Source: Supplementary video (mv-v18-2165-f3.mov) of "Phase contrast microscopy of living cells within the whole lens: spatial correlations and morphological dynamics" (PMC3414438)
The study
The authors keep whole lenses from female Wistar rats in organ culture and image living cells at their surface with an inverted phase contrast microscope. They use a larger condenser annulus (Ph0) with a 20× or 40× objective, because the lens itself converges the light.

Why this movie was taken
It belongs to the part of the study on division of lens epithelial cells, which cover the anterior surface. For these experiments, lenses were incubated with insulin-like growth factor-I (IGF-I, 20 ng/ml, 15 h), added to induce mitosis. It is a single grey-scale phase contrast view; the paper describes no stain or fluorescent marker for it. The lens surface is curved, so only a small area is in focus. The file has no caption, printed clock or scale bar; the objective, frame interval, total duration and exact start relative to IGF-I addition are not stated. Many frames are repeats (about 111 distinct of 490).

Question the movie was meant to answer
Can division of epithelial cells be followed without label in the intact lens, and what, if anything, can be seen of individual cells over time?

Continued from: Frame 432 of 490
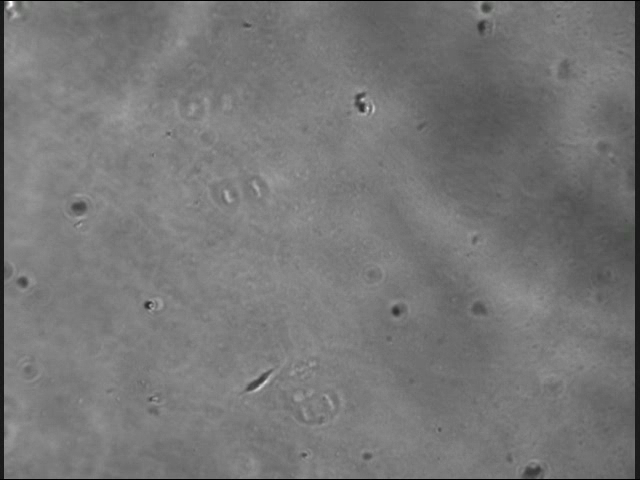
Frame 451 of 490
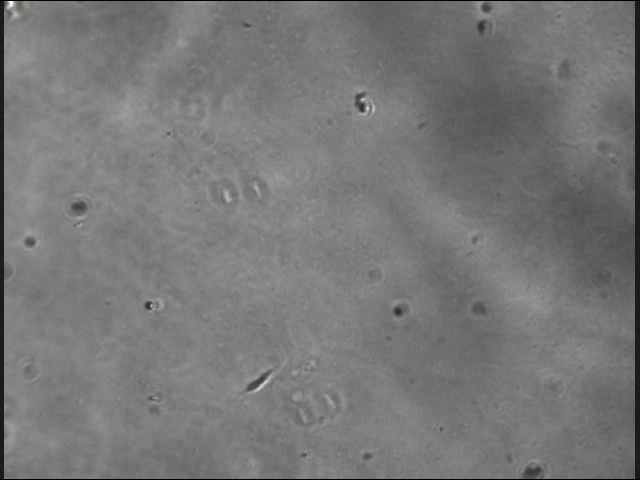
The third cell, beside the spindle-shaped cell, now appears to pass from anaphase into early cytokinesis. Its two chromosome masses reach about the same final spacing as in the other two cells and become more slanted, while the single rounded outline resolves into two adjoining lobes with an indentation between them, clearest on the side away from the pale bodies. A contractile ring pulling in the membrane between the masses would do this, although a dark granule lying at that edge may exaggerate the notch. I cannot see whether the daughters have fully parted. The pale bodies stay in place as the nearby mass tilts, which again favours vesicles or blebs.

The intermediate cell's daughters hold their spacing, each with a compact bar, and a thin boundary becomes visible between them, as it did earlier in the first cell. The first cell's daughters fade further, as expected if they are flattening back into the sheet. The fourth cell keeps its slanted, uneven streak, possibly a plate still being assembled. A dark round body drifts steadily along the edge of the view, clearly unattached to the epithelium.

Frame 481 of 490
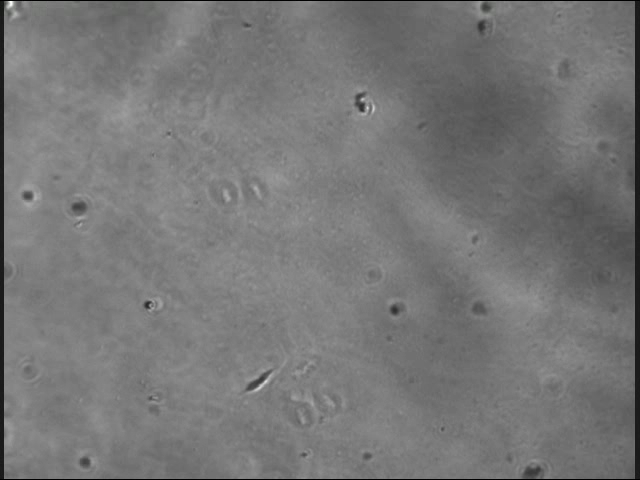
The third cell, beside the spindle-shaped cell, probably carries its cytokinesis further. Its two lobes become more distinct, each holding a compact pale mass, and a bright line grows between them, reaching the pale bodies at one edge. The line lies where the daughters' new boundary should be, and similar boundaries formed in the first two cells, so the branched figure here is probably that boundary meeting the pale bodies rather than a stray chromosome. A remaining midbody bridge could not be resolved.

The intermediate cell's daughters hold their spacing on either side of their own clearer boundary, and their bars soften only slightly, so chromatin decondensation is not yet clear. The first cell's daughters are now barely distinguishable from the sheet, further supporting flattening and a return towards interphase; anchored bodies beside them have not blurred.

The fourth cell, at the tip of the spindle-shaped cell, closes the gaps in its streak to form a more continuous, slanted bar. After its earlier round cluster and clumps, this fits chromosomes lining up at metaphase, although it has no clear rounded outline. The unattached round bodies keep drifting while the dividing cells stay in place.

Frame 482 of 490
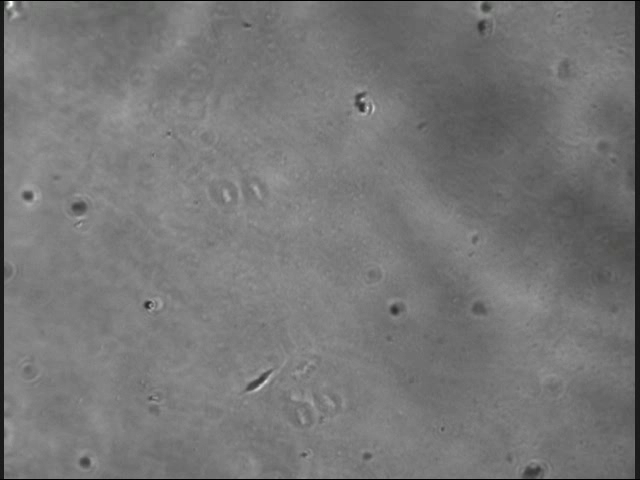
The epithelium does not visibly change in this single step. The third cell's two lobes, the intermediate cell's two daughters with their compact bars, and the fourth cell's slanted bar near the tip of the spindle-shaped cell all keep their form and spacing. Even the unattached round bodies, which usually wander, stay where they were, so this is almost certainly a repeated frame. The stillness therefore cannot be read as a pause in cytokinesis or in chromatin decondensation, and it does not show whether the fourth cell's bar is a settled metaphase plate.

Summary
The lens epithelium is a single anchored sheet whose cells can divide without leaving the layer; IGF-I was added to promote mitosis. Early on, only faint granules showed (frame 1). The cell farthest from the spindle-shaped cell gathered curled threads into pale clumps (53), a streak (81) and a metaphase-like plate (121). The intermediate cell followed by 201 and the cell beside the spindle-shaped cell by 231. Their plates rocked in place, and the third loosened and recovered, probably while the spindle checkpoint waited for full attachment.

Chromosome separation then appeared one cell at a time: the farthest from about 281, the intermediate by 371 and the third by 432. In each, the masses stopped slightly more than one plate length apart. Two-lobed forms consistent with actomyosin-ring cytokinesis followed by 331, 432 and 451. The farthest pair had nearly merged optically with the sheet by 481, probably by flattening and chromatin decondensation. A fourth cell, at the tip of the spindle-shaped cell, went from a round, grainy cluster (341) through clumps (371) to a slanted bar (481). Real durations are unknown because the frame interval is not given; if the distinct images are evenly spaced, each plate lasted two to four times as long as the passage from separation to two lobes.

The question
The movie answers the question clearly for following division, and partly for single-cell detail. Three cells in the intact lens can be followed without label from metaphase-like plates (231) through chromosome separation (301, 371, 432) to paired daughters (341, 482), and a fourth from probable prophase to a forming plate (341, 482). The same sequence, staggered between cells, is hard to explain by cell death, and anchored bodies stay equally sharp throughout, so a general focus change does not explain it either. Plates, their rocking, cell outlines and new boundaries between daughters are visible. A bright spot on the first pair's boundary (371) may be a midbody. Spindle fibres and new nuclear envelopes are not resolved, and neighbouring interphase cells stay nearly invisible. Without an untreated lens, the movie cannot show that IGF-I caused these divisions.

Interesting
First, three cells separated chromosomes in the plane of the sheet, along axes within about 30° of one another (341, 482), but the fourth cell's bar lies nearly perpendicular to the third cell's plate (481). I am confident of in-plane division but doubt a single shared axis. In zebrafish lens epithelium, division orientation varies by region and follows cell long axes (PMC4197447). Mapping many divisions against cell shape and the equator, then perturbing LGN or capsule tension, would test this.

Second, plates rocked and loosened for long, differing periods, whereas separation and furrowing followed a more similar course in all three cells. This fits a variable checkpoint wait followed by a more stereotyped exit, but three cells are few. Live DNA and kinetochore labels, with an MPS1 inhibitor, would test it. The pale bodies beside the third cell grew before its anaphase and did not move to a pole, so vesicles or blebs are more likely than a lagging chromosome.

Third, the four divisions were ordered in time toward the spindle-shaped cell (121, 201, 231, 481). Local signalling could coordinate them, but four cells could follow this order by chance. Wider, longer imaging with a cell-cycle reporter, with and without IGF-I, would tell.

